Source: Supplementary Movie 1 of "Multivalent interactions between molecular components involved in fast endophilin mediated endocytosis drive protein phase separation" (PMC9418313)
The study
The authors use purified proteins and artificial membranes, without cells, to ask how endophilin, a membrane-binding and membrane-bending protein, behaves with its binding partners in this endocytic pathway. One partner is lamellipodin (LPD), used here as a fragment of its C-terminal domain (amino acids 850–1250).

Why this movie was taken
It belongs to tests of how LPD affects endophilin's action on membranes. A giant unilamellar vesicle (DOPS/DOPE/DOPC with a trace of Texas Red lipid) was mixed with 1 µM rat endophilin A1, 10% of it labelled with Alexa 488 (green, "Endo"). Vesicles bearing endophilin-formed membrane tubules were chosen. LPD fragment labelled with Alexa 647 (magenta, "LPD") was added to the chamber to 100 nM and left to diffuse down to the vesicle. Single merged confocal view at the vesicle's equator; overlap of the two colours looks white. The lipid colour is not listed in the frame labels. About 3.2 s per frame; printed clock 381.5 to 519.1 s (its zero point is not stated). Scale bar 10 µm.

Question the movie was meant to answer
Does adding LPD change the endophilin-coated membrane and its tubules, and where do the two proteins go over time?

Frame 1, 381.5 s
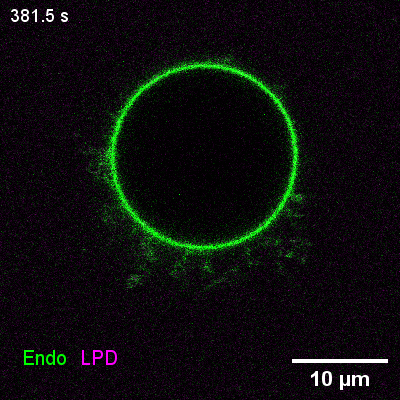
Endophilin has coated this vesicle and drawn part of its membrane outward into tubules, and the first LPD is already reaching it. Endophilin works as a dimer: its crescent-shaped N-BAR domain binds negatively charged lipid, here DOPS, while amphipathic helices wedge into the outer leaflet. When enough dimers gather, they bend the membrane and stabilise tubes, resembling the narrow carriers of fast endophilin-mediated endocytosis. Each dimer also carries two SH3 domains, and the LPD C-terminal region has many proline-rich motifs that bind endophilin SH3 domains directly, enough for one LPD to hold several endophilins (PMC3801443). The experiment asks whether that bridging reorganises the coat and alters the tubules.

Endophilin now forms a continuous, nearly even layer around a round vesicle about 19 µm across, with no obvious clusters. The LPD signal inside the lumen is only about half that of the bath, so the membrane appears sealed and LPD acts from outside. Faint endophilin-bearing threads and tufts reach up to about 6 µm into the bath, mostly from the lower half and one flank; they are probably thin, mobile tubules only partly in the confocal plane. A thin rim of LPD, a little over twice the bath signal, already follows the whole coat, and a trace lies on some tubules. It probably reports early binding, although a little spill-over from the bright endophilin label cannot be excluded.

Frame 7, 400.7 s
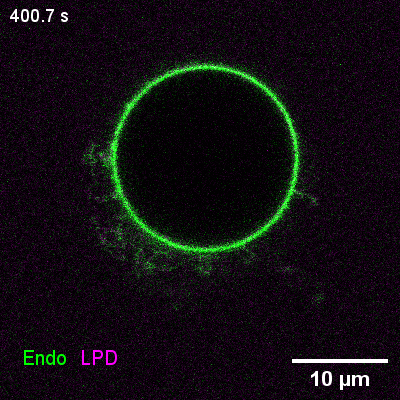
LPD is binding the endophilin coat steadily. Between 381.5 and 400.7 s the LPD excess on the rim over the bath more than doubles, all around the vesicle and somewhat ahead along the top, while the LPD signal in the bath also climbs. This fits molecules diffusing down and docking on exposed endophilin SH3 domains. With endophilin at 1 µM in the bath, some LPD may arrive already bound to soluble endophilin. The tubules gain LPD over the same seconds, so both curved and nearly flat endophilin scaffolds are accessible to it.

The membrane has not yet responded. The vesicle keeps its size and round shape, and endophilin remains a continuous layer without clear clusters. The tubules still reach about 6 µm and the total endophilin in the fringe is unchanged. They bend and sweep in and out of the confocal plane within seconds, some briefly showing several micrometres of curved length, so they are flexible and probably driven by thermal motion. Changes in the visibility of any one tubule are not evidence of growth or loss, and nothing suggests that LPD has yet crosslinked or stiffened them.

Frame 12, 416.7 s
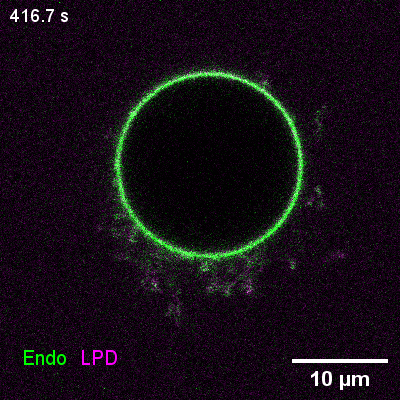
LPD is accumulating on the endophilin coat and, relative to endophilin, even more on the tubules. By 416.7 s the LPD excess on the rim is about four times that at 381.5 s. It rises around the whole circumference together, with the top somewhat ahead, and at a steady pace that tracks the slow climb of LPD in the bath. Supply by diffusion therefore probably limits binding, with LPD docking on endophilin SH3 domains as it arrives.

The tubules carry roughly twice the LPD per endophilin signal of the rim, and a few spots near their outer ends are LPD-dominated. The rim's endophilin display is partly clipped, which would make the true contrast larger rather than smaller. LPD may favour the dense endophilin scaffold on curved membrane, or simply reach these exposed threads first. Tubule motion between channel scans could still separate the two signals within single spots.

The vesicle stays round, about 19 µm across, with a dark lumen and no distinct coat patches. The tubules still change shape every few seconds and the endophilin fringe has not shrunk, so LPD binding has not yet immobilised or shortened them.

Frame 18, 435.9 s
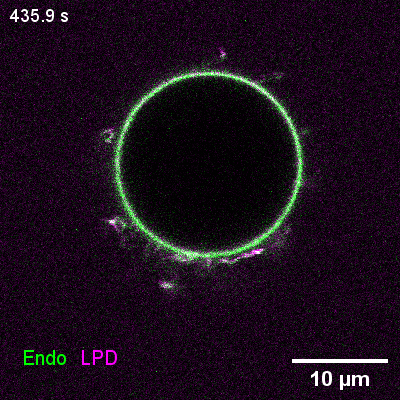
LPD is now changing the tubules as well as binding them: endophilin-coated threads are gathering into dense, LPD-rich structures and may be starting to pull in. The LPD excess on the coat is about six times its value at 381.5 s. Isolated bright spots appear from about 420 s, then by 432.7 s several compact clumps and short strands rich in both proteins stand out on the lower side. By 435.9 s much of the fringe there has gone: the outer reach of endophilin is about 4 µm instead of about 6 µm, the shortest so far. A partial loss of fringe at 426.3 s recovered, so one frame is not yet proof of retraction. An LPD-rich strand about 4 µm long lies close against the membrane, near where it lay 3 s earlier; two frames cannot show whether it is held there.

LPD chains probably bridge SH3 domains on neighbouring endophilin dimers, sticking tubules to one another and perhaps to the vesicle coat. Multivalent SH3–proline-rich pairs can also condense in other systems, so local protein condensation is possible. Tubules swinging into focus could explain single flashes, less easily the combined brightening and loss of fringe.

LPD keeps accumulating gradually on the rim, while the vesicle holds its size, shape and continuous endophilin layer.

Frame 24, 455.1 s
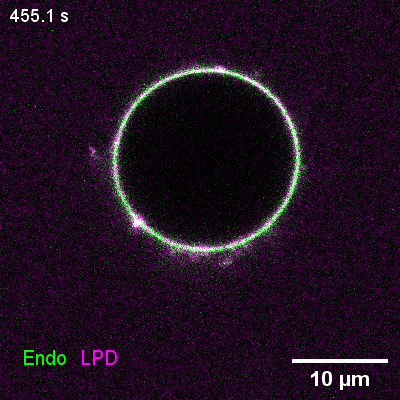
The endophilin tubules are contracting toward the vesicle, and the first lasting foci rich in both LPD and endophilin are forming on its surface. Between 435.9 and 455.1 s the outer reach of the endophilin fringe falls from about 4 to 2.5 µm and the fringe area beyond 1.5 µm drops by more than two thirds. The loss proceeds over several frames, so single tubules leaving the plane explain it poorly. Endophilin on the rim keeps its brightness, so bleaching does not explain it either.

The LPD-rich strand swings out as a hook at 439.1 s, so contact with the coat can still be lost. Clumps appear and fade beneath the vesicle at 442.3 and 451.9 s. A small focus at the top of the rim stays in nearly the same place from about 439 s. On the lower left, a loose LPD-rich tuft visible since about 436 s sits on the membrane by 451.9 s and is more compact at 455.1 s. These foci are therefore probably tubules folded or drawn back onto the vesicle, with LPD bridging endophilin SH3 domains on tubule and coat; local co-clustering within the coat is also possible.

The coat keeps gaining LPD around its whole circumference without visible loss of endophilin. The vesicle's diameter is unchanged, as expected whatever happens to the tubule membrane, because the size of a sealed round vesicle is set by its volume.

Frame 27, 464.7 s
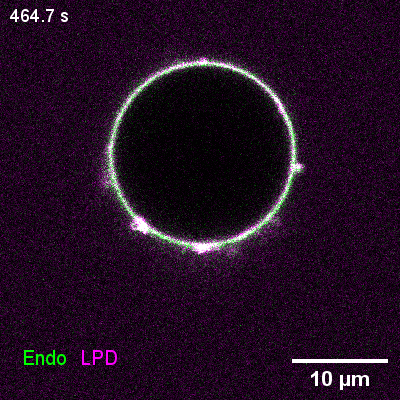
LPD and endophilin are now gathering the remaining tubule material into compact, mixed clusters on the vesicle surface. Little endophilin extends beyond 2 µm any more. The lower-left focus thickens by 458.3 s into a ragged clump about 2 µm across and persists. Beneath the vesicle, several small spots at 458.3 s give way to one clump just outside the rim at 461.5 s, then to a bright patch against the membrane at 464.7 s, though one frame cannot show that it has settled. A faint spot on the right flank also becomes a compact bump.

This sequence favours tubules contracting, adhering to one another and collapsing onto the vesicle, probably because LPD bridges endophilin SH3 domains, over clustering purely within the flat coat. Protein condensation could contribute; without the lipid signal, the clumps' membrane content is unknown. The foci follow the vesicle as it drifts about 0.7 µm, and the top and lower-left foci also shift the same way around the rim by some 7–9°. They are therefore probably attached, and the vesicle may be turning slowly as it drifts.

A faint haze remains at the lower edge, so some tubules may persist. The rim between foci keeps gaining LPD, with endophilin still continuous and the vesicle round at about 19 µm.

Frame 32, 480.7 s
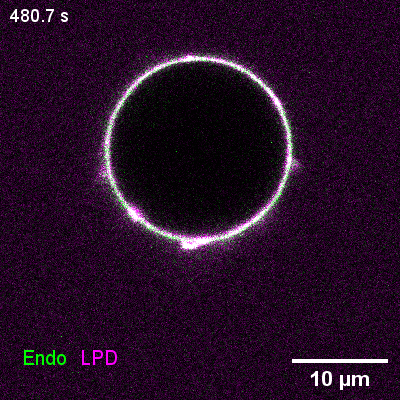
The tubules have almost finished pulling in, and LPD and endophilin are now rearranging the material held near the surface; the attachment is loose and not one-way. The outer reach of endophilin stays near 2 µm throughout. Under the vesicle, the dense patch fades by 467.9 s. An LPD-rich tuft then appears, lies along the membrane as a strand about 3 µm long at 474.3 s, tilts outward at 477.5 s and is a compact clump against the rim by 480.7 s. It is probably a tubule, or a bundle of them, anchored near one end and bridged to the coat by weak, reversible SH3–proline-rich contacts.

The lower-left focus is steadier, changing from a ragged clump to a smaller, flatter patch, as expected if its tubules are being pulled flush with the coat, though part may have left the plane. The right-flank bump comes and goes. The foci do not yet hold fixed spacings: the top focus shifts about 5° around the rim while the left and upper-right foci hardly move, so the coat is not visibly locked into one rigid shell.

LPD keeps enriching on the rim all round. Endophilin remains continuous, and the vesicle is still round and about 19 µm across.

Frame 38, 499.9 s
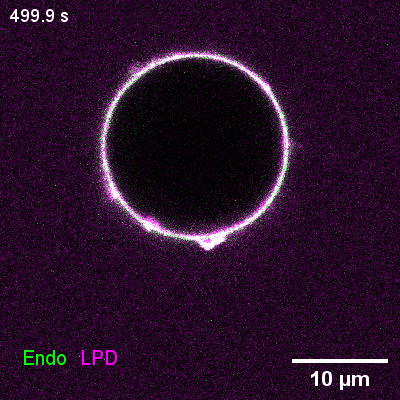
LPD and endophilin now hold the collapsed tubule material in lasting foci, which move around the rim in the same direction but not by equal amounts. Between about 481 and 503 s the bottom, lower-left and left-flank foci shift together by about 16°, keeping their spacing, while the top and upper-right foci shift only about 9–10°. The vesicle is probably turning, as it drifts slightly in the bath. The three lower foci behave as if mechanically linked, perhaps because LPD crosslinks the endophilin between them. The unequal shifts argue against the whole coat being one rigid shell, although tilt or reshaping of a focus could add a few degrees. Bath flow and the slow diffusion of large foci could also keep neighbours together without crosslinks.

The bottom cluster stays against the coat, repeatedly showing a dim gap and spreading to about 3 µm by 499.9 s. It looks like a tubule or bundle bridged to the membrane at two points rather than hanging by one. A diffuse tuft on the left flank also tightens into a compact patch by 493.5 s and flattens, while faint tufts persist elsewhere.

Turning of the vesicle could also explain some earlier fading and reappearance of foci. The rim is LPD-rich all round, and the vesicle remains round and about 19 µm across.

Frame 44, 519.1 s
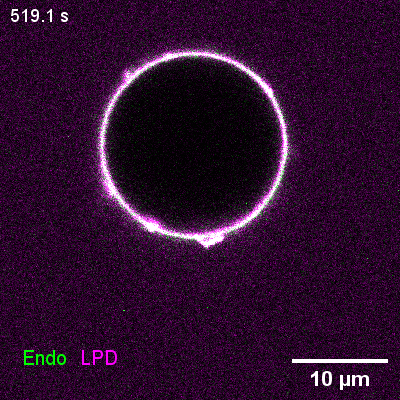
LPD and endophilin have settled into a nearly stationary state, with the collapsed tubule material held in foci on the vesicle. From about 503 to 519.1 s the bottom, lower-left and left-flank foci keep their places to within a degree or two, and the earlier shift around the rim has stopped. The vesicle's drift has also become small, so the halt may reflect calmer bath flow as much as a stiffer coat. The bottom cluster, which was restless until about 480 s, now only flexes slightly and keeps its two-footed shape and dim gap. Many SH3–proline-rich contacts, each weak and reversible, probably add up to a lasting attachment. The upper-left tuft tightens somewhat and the left-flank focus flattens, so some compaction may continue.

No long tubules re-extend in this plane: endophilin beyond 1.5 µm now covers only a few per cent of the area it did at 381.5 s, and the vesicle stays round, sealed and about 19 µm across. Both proteins remain all around the rim, but its near-saturated signal cannot show whether LPD binding has reached equilibrium, and LPD in the bath is still rising. LPD therefore appears to make endophilin tubules contract and adhere to the vesicle without stripping the coat; whether they remain tubular inside the foci needs the lipid signal, and LPD's causal role needs an LPD-free control.

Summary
Endophilin dimers bind negatively charged membrane through crescent-shaped BAR domains and wedge helices into it, drawing out thin tubules. Their SH3 domains remain available to LPD's proline-rich motifs, so one LPD chain could link several dimers (PMC3801443). At 381.5 s endophilin coats a sealed vesicle about 19 µm across, with flexible tubules reaching about 6 µm into the bath and a little LPD already on the coat. LPD then accumulates steadily as its bath level climbs: its excess on the rim more than doubles by 400.7 s and is about fourfold by 416.7 s, while the tubules keep their reach. From about 420 s dense spots rich in both proteins form on the tubules. Between about 433 and 455 s the fringe contracts from about 6 to 2.5 µm and foci form on the membrane. By 465–481 s little extends beyond 2 µm, and the remaining material rearranges loosely and partly reversibly. The foci shift intermittently around the rim from about 455 s, most clearly from 481 to 503 s, and are nearly stationary by 519.1 s. Endophilin remains continuous and the vesicle round throughout, while bath LPD still rises at the end.

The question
Largely answered for this vesicle. LPD joins the endophilin coat everywhere and becomes concentrated with endophilin in foci, without visibly displacing it (compare 381.5, 455.1 and 519.1 s). The endophilin fringe holds steady for about 50 s while LPD builds up, then contracts within about 25 s and does not return. Tubules leaving focus one by one explain this poorly, and endophilin on the rim does not fade, so bleaching is not the cause. The likeliest reading is that LPD crosslinks endophilin, so that tubules bundle, contract and adhere to the vesicle, as the authors' caption also concludes. The companion movie repeats the sequence: tubules on another vesicle gather LPD and collapse into foci, and a thick LPD-rich bundle draws a second vesicle closer, from roughly 17 to 10 µm, which its caption attributes to raised membrane tension. Tension is not measured in the present movie, and without lipid signal adhesion, retraction and protein condensation cannot be separated. Causality still needs matched vesicles given buffer or an LPD fragment unable to bind SH3 domains.

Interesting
1. Tubules carry about twice the LPD per endophilin signal of the rim at 416.7 s, and the rim's clipped endophilin makes this an underestimate. LPD may prefer curved endophilin scaffolds, or reach exposed tubules first. Confidence: moderate for the difference, low for its cause. Test: measure LPD per endophilin, with unclipped channels, on membrane tethers pulled to different radii.

2. The lower foci shift together by about 16° between 481 and 503 s, but the upper ones by only about 9–10°, and then all but stop. LPD may link neighbouring foci through the coat, yet the coat is not clearly one rigid shell; vesicle drift and bath flow could produce the turning and its halt. Confidence: low. Test: photobleach endophilin and lipid separately, with and without LPD, and repeat with SH3-mutant endophilin.

3. The lumen excludes most LPD and the diameter stays within about 1% as tubules collapse, so the membrane probably does not leak. A sealed round vesicle keeps its diameter because its volume is fixed, so constant size says nothing about where tubule membrane goes. Returned membrane would instead slacken the outline, and no floppiness appears, which fits membrane held in the foci or too little area to notice. Confidence: high for no gross leak, low for membrane fate. Test: volumetric lipid imaging, electron microscopy of foci and micropipette aspiration.

